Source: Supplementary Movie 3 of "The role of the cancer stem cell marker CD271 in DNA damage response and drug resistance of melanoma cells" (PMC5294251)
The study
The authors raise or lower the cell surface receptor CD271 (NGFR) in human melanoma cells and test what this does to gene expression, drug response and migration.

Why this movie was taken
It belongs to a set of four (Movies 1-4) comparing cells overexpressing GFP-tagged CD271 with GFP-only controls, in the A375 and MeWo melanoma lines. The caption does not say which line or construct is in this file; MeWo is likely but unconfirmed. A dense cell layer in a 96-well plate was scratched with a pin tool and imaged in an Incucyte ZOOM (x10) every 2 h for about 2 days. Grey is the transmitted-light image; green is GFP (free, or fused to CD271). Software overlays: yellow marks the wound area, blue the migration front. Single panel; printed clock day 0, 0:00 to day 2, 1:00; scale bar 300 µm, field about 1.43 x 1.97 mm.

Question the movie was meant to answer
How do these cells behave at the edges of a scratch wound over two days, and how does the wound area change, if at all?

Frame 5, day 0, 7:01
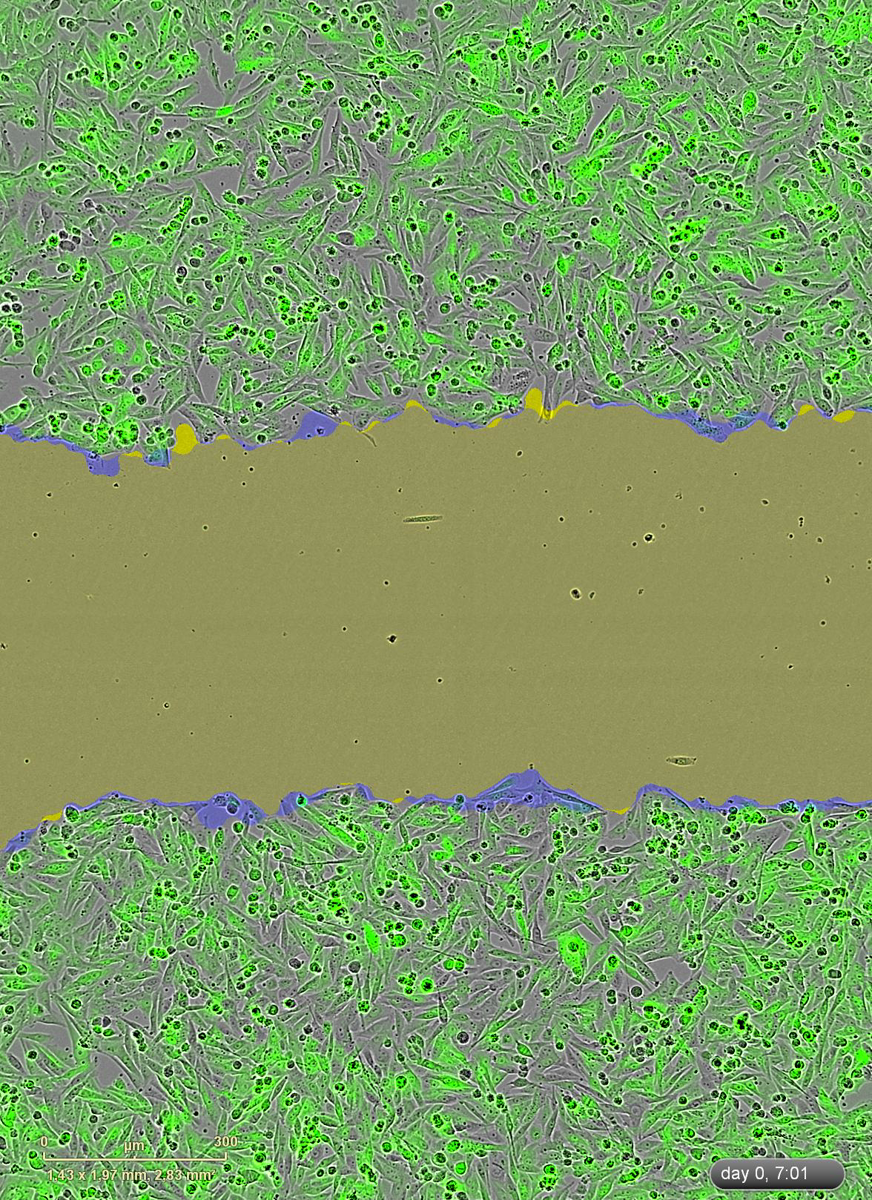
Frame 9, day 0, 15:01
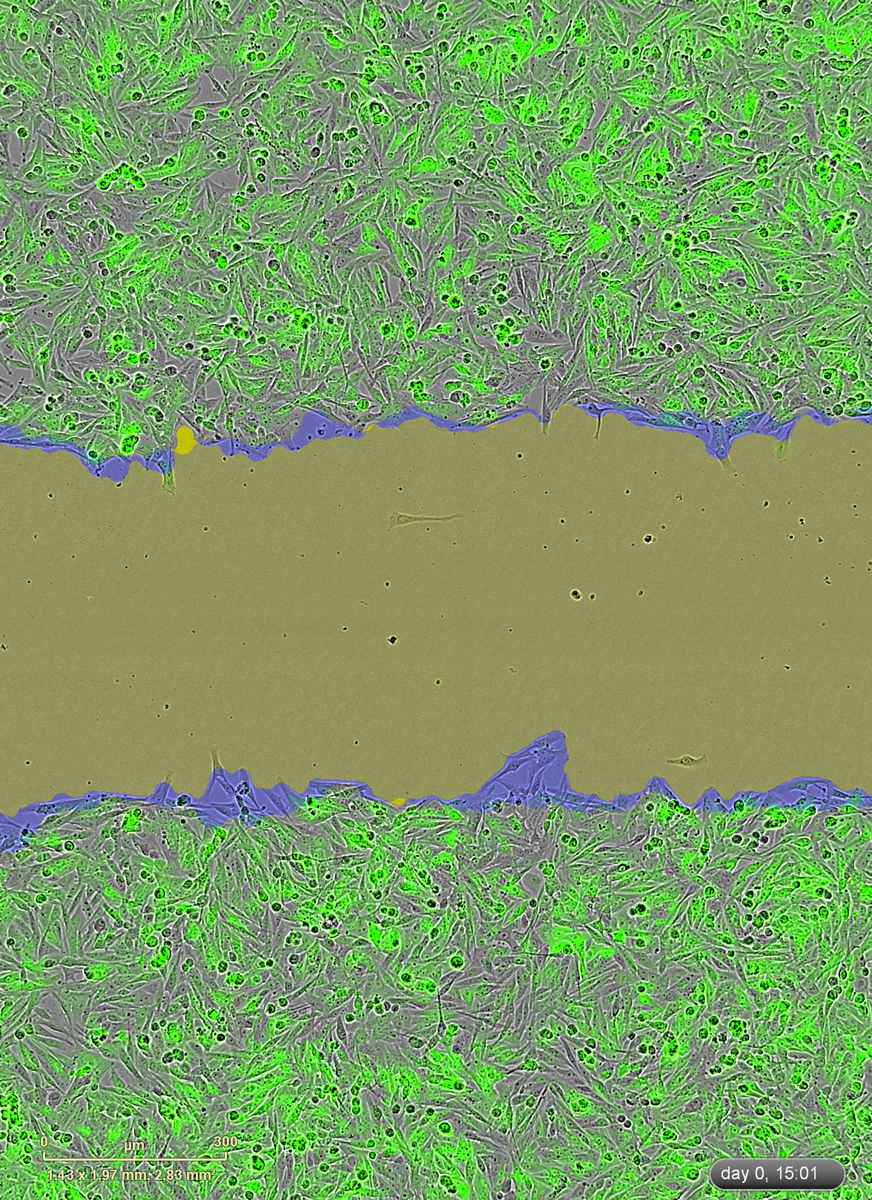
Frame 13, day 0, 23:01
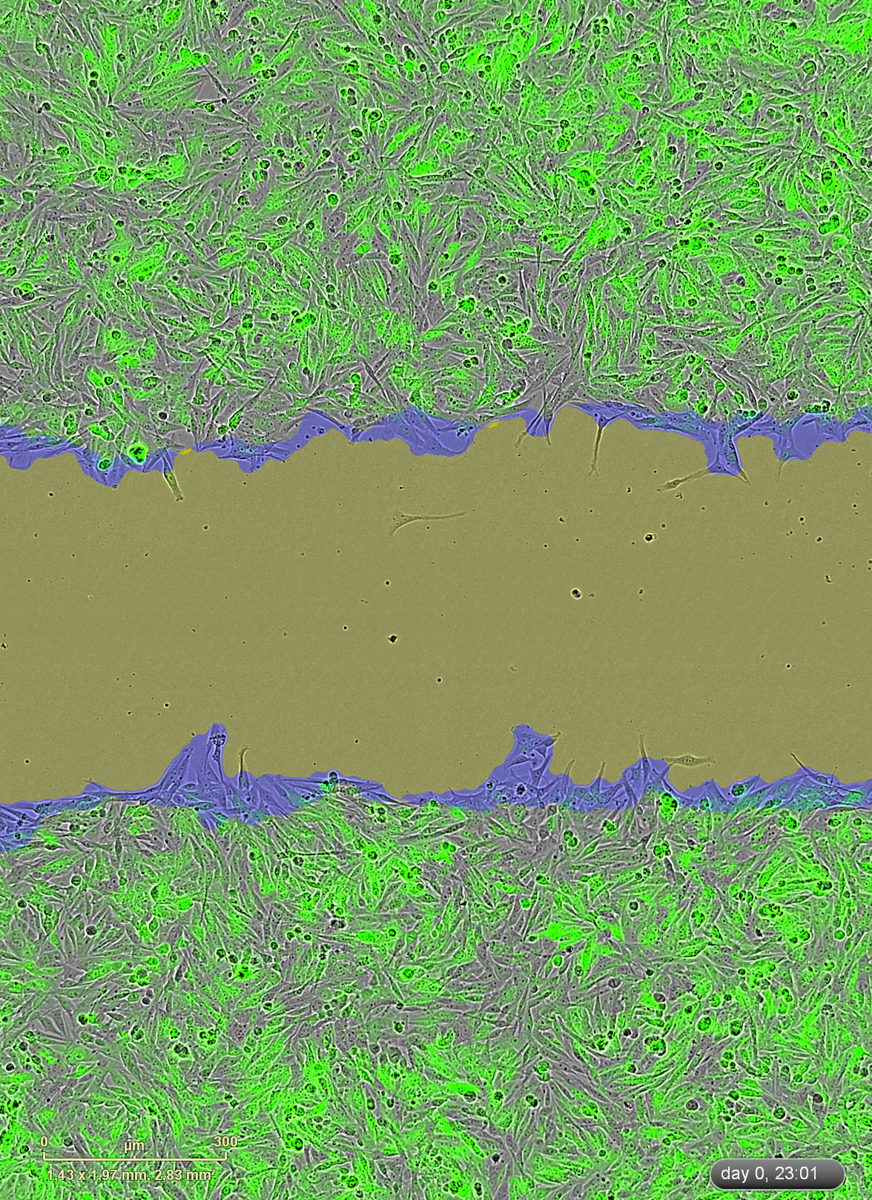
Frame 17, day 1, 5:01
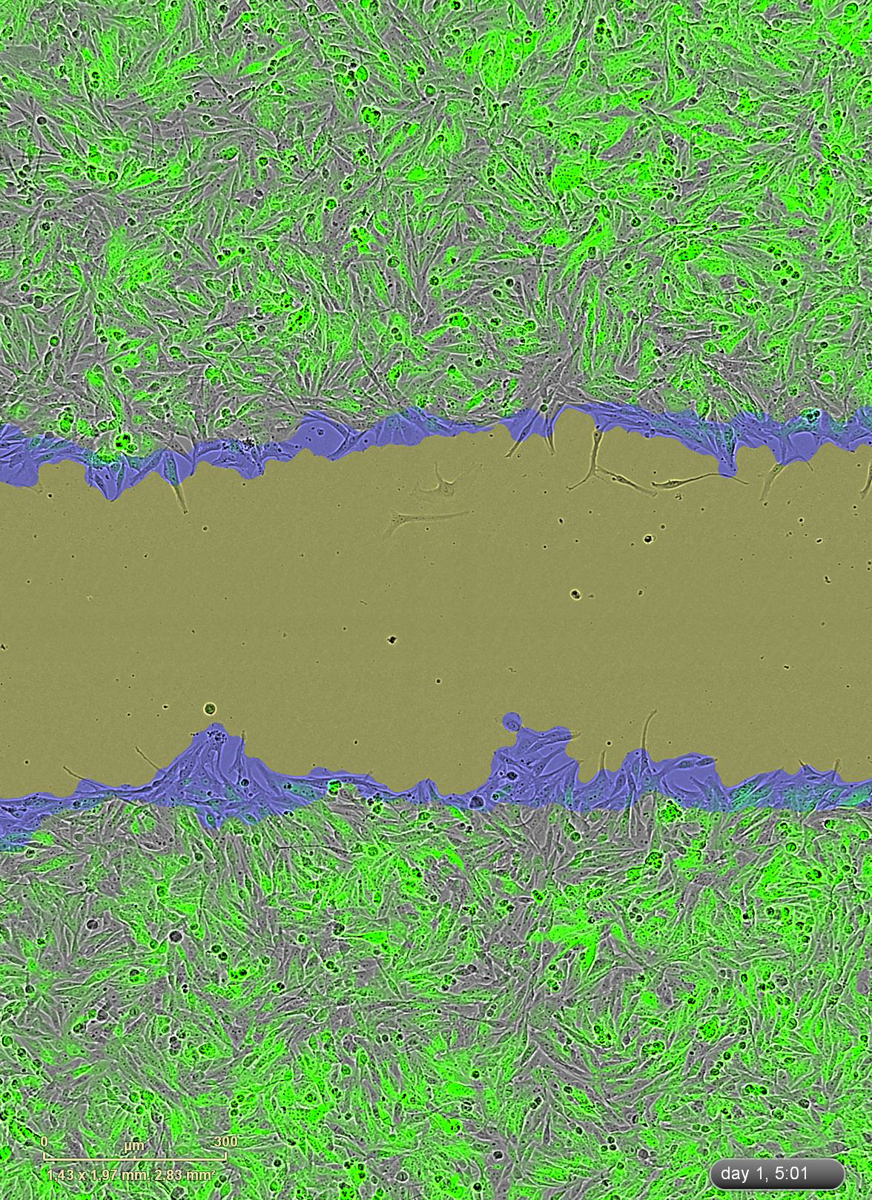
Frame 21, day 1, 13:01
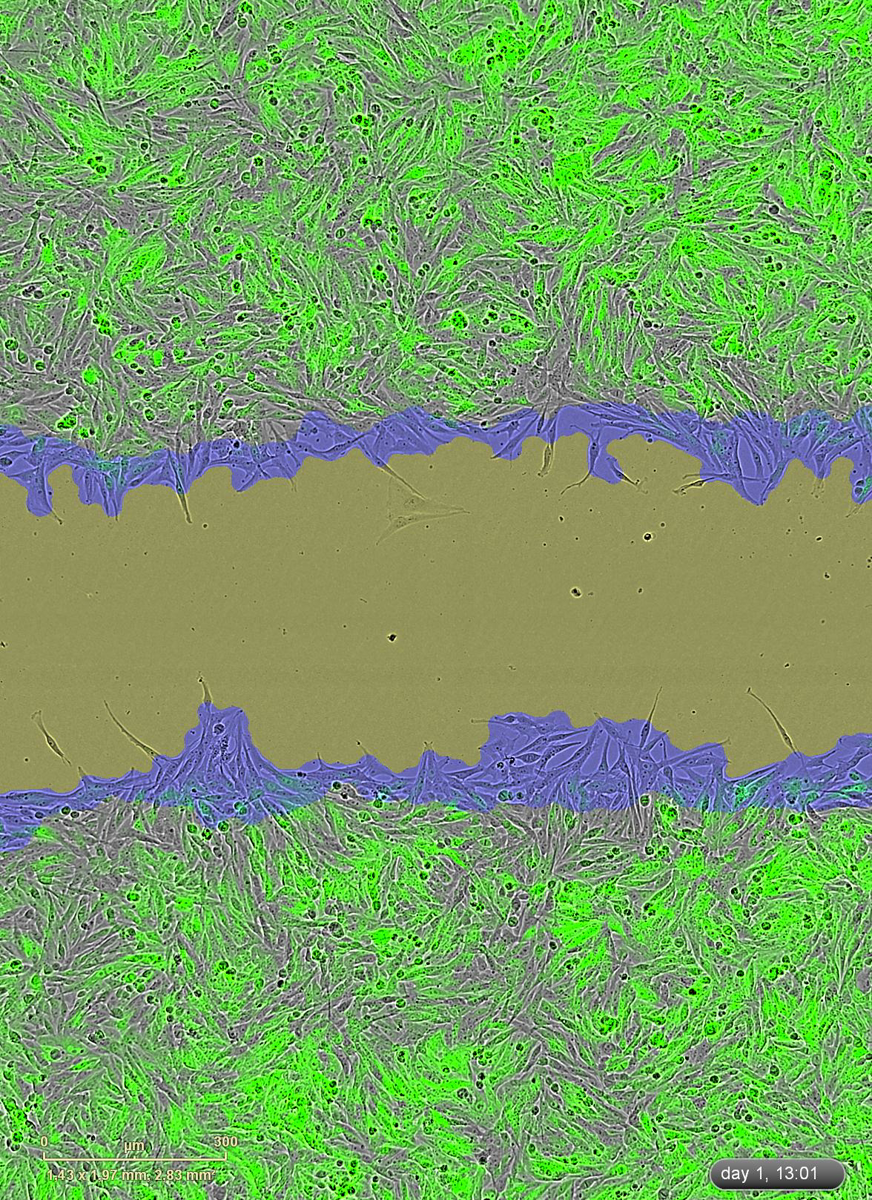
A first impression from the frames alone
The leading groups seem to come from GFP-low domains, with corridors of weak cells running back behind the tongues. Seen: from about frame 5 a GFP-low region lies behind the first lower tongue. It persists as the tongue becomes a plateau. A similar weak area lies behind the second tongue. Many bright patches sit deeper and stay nearly in place. This adds to the notes' finding of a dim margin, because the weak cells appear to form patches that line up with the advancing sites. Inference: construct-low cells may spread or lead better, high expression may restrain motility, or active spreading may thin cells and dilute the signal. If the construct is CD271-GFP, this would bear on the study. If it is free GFP, it would point to cell state or thickness. The overlay dims the signal inside the front, so only the area behind the original edge counts, and two tongues are a small sample.

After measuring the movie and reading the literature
Dim wound-edge cells not shown to be leaders
In a scratched layer of melanoma cells only one of two leading groups grew from a dim patch, and the opposite wound edge showed the reverse trend, so weak green signal before the groups form is not shown to mark future leaders; cells that move into the gap become dim later.

Limits first: the deciding tests (GFP divided by a volume marker, sorted bright and dim cells, replicate wounds) cannot be run on this movie. What can be run is whether GFP behind the margin, before tongues form, predicts where they form. It does not do so consistently.

The closure and bright mosaic match the MeWo GFP-only control of Supplementary Fig S6A, while Movie 4 matches MeWo NGFR/CD271. This is inferred. If right, green here says nothing about CD271 level.

Seen: bright and dim patches are real and persist, with map correlations to frame 1 of 0.44-0.54 after two days. The link to leaders holds for 1 of 2 tongues. Tongue 2's near margin is at the 12th percentile of its edge at frame 1, the 5th at frames 3-5 and the lowest by frame 13; deeper than about 115 um it is unremarkable, so no long corridor is shown. Tongue 1 grows from average-GFP cells, at the 36th-66th percentile.

Along whole margins, frame-1 GFP does not predict advance at the lower edge (r=-0.27, p=0.48). At the upper edge brighter stretches advanced more (r=+0.44, p=0.03). Two of two other movies tested give no significant prediction, though Movie 4's trend is always negative. One wound has few independent segments, so a weak effect could be missed.

Also seen: the front becomes dim over time. The first 20 px behind it start at 30-31 and end at 1, while the deep layer brightens. The overlay explains only about a quarter. Dimming is not even: at frame 13 fast stretches have dimmer tips than slow ones (lower 2 against 16; upper 4 against 10), and by frame 28 both are 1. This fits either more spreading at fast tips or dim cells leading, and so counts partly against my reading.

Two isolated cells in the gap could be followed, and both dimmed per area as they spread. One kept about two thirds of its summed signal while its area roughly doubled, as dilution predicts; the other lost nearly all of it, more than dilution predicts. A display floor is my inference there; bleaching or GFP loss is untested. Against a general rule, many cells in Movie 1's gap stay bright. So dim front cells need not descend from GFP-low domains, but the cause of the dimming is not proven.

The paper reports only wound width. The nearest paper I opened finds that follower mechanics, not an expression marker, precede leaders in epithelium. I judge the claimed link a coincidence of one dim patch with one tongue, plus later dimming of cells entering the gap. Nothing new is established.

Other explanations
1. Construct-low cells lead. For: tongue 2; negative trends at the lower edge and in Movie 4; dimmer fast tips at f13. Against: tongue 1, reversed upper edge, no significant prediction in 2 of 2 other movies. About 12%.
2. High CD271 restrains motility. Against: this file very likely is MeWo GFP-only (wound loss 150 px, about 246 um, v about 230 um for GFP and 440 um for NGFR in Fig S6A; Movie 4 loses 296 px, about 486 um), and the paper finds CD271 speeds closure. Under 3%.
3. Overlay hides GFP. It cuts only about 25%, and the decline begins outside it. Minor.
4. Local cell density. Upper edge coverage v advance at f13 r=0.50, p<0.01; lower r=-0.04. Cannot tell.
5. Uneven illumination. Wound background is flat here but not in Movies 1, 4 and 5.

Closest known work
Nearest opened: PMC6110746 (passages read). In epithelial MDCK sheets, raised traction and stress a few cell layers behind the margin precede leaders. Same: looks for a property behind future leaders. Differs: mechanical, cohesive epithelium, no expression marker. PMC5719420 (passages read): CD271 overexpression lowers melanoma adhesion and proliferation and promotes invasion; differs because no scratch-edge GFP map and this movie is very likely GFP-only. PMC4506581, PMC3897450 and PMC3728925: search abstracts only, not opened. Nothing on GFP-low leaders was found in five searches. What is left as new: nothing established.

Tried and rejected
First edge finder was wrong and discarded; a check returned nothing. First correlations were driven by image-border columns and an uninformative mask; redone on columns 20-850. My earlier statement that fast and slow stretches dim alike was tested and is wrong at intermediate times. Fixed-edge comparison at f1: lower fast columns slightly dimmer (30 v 39 at 2-20 px, equal at 40-70), upper fast columns brighter (41 v 24 at 20-40). Three other gap objects (C, D, E) were debris-like or vanished without spreading and were not used. Cell B's values after f9 may include a neighbouring outgrowth. Not possible here: a volume marker, raw GFP, sorted-cell mixing, replicate wounds, reliable tracking or counting inside the layer.

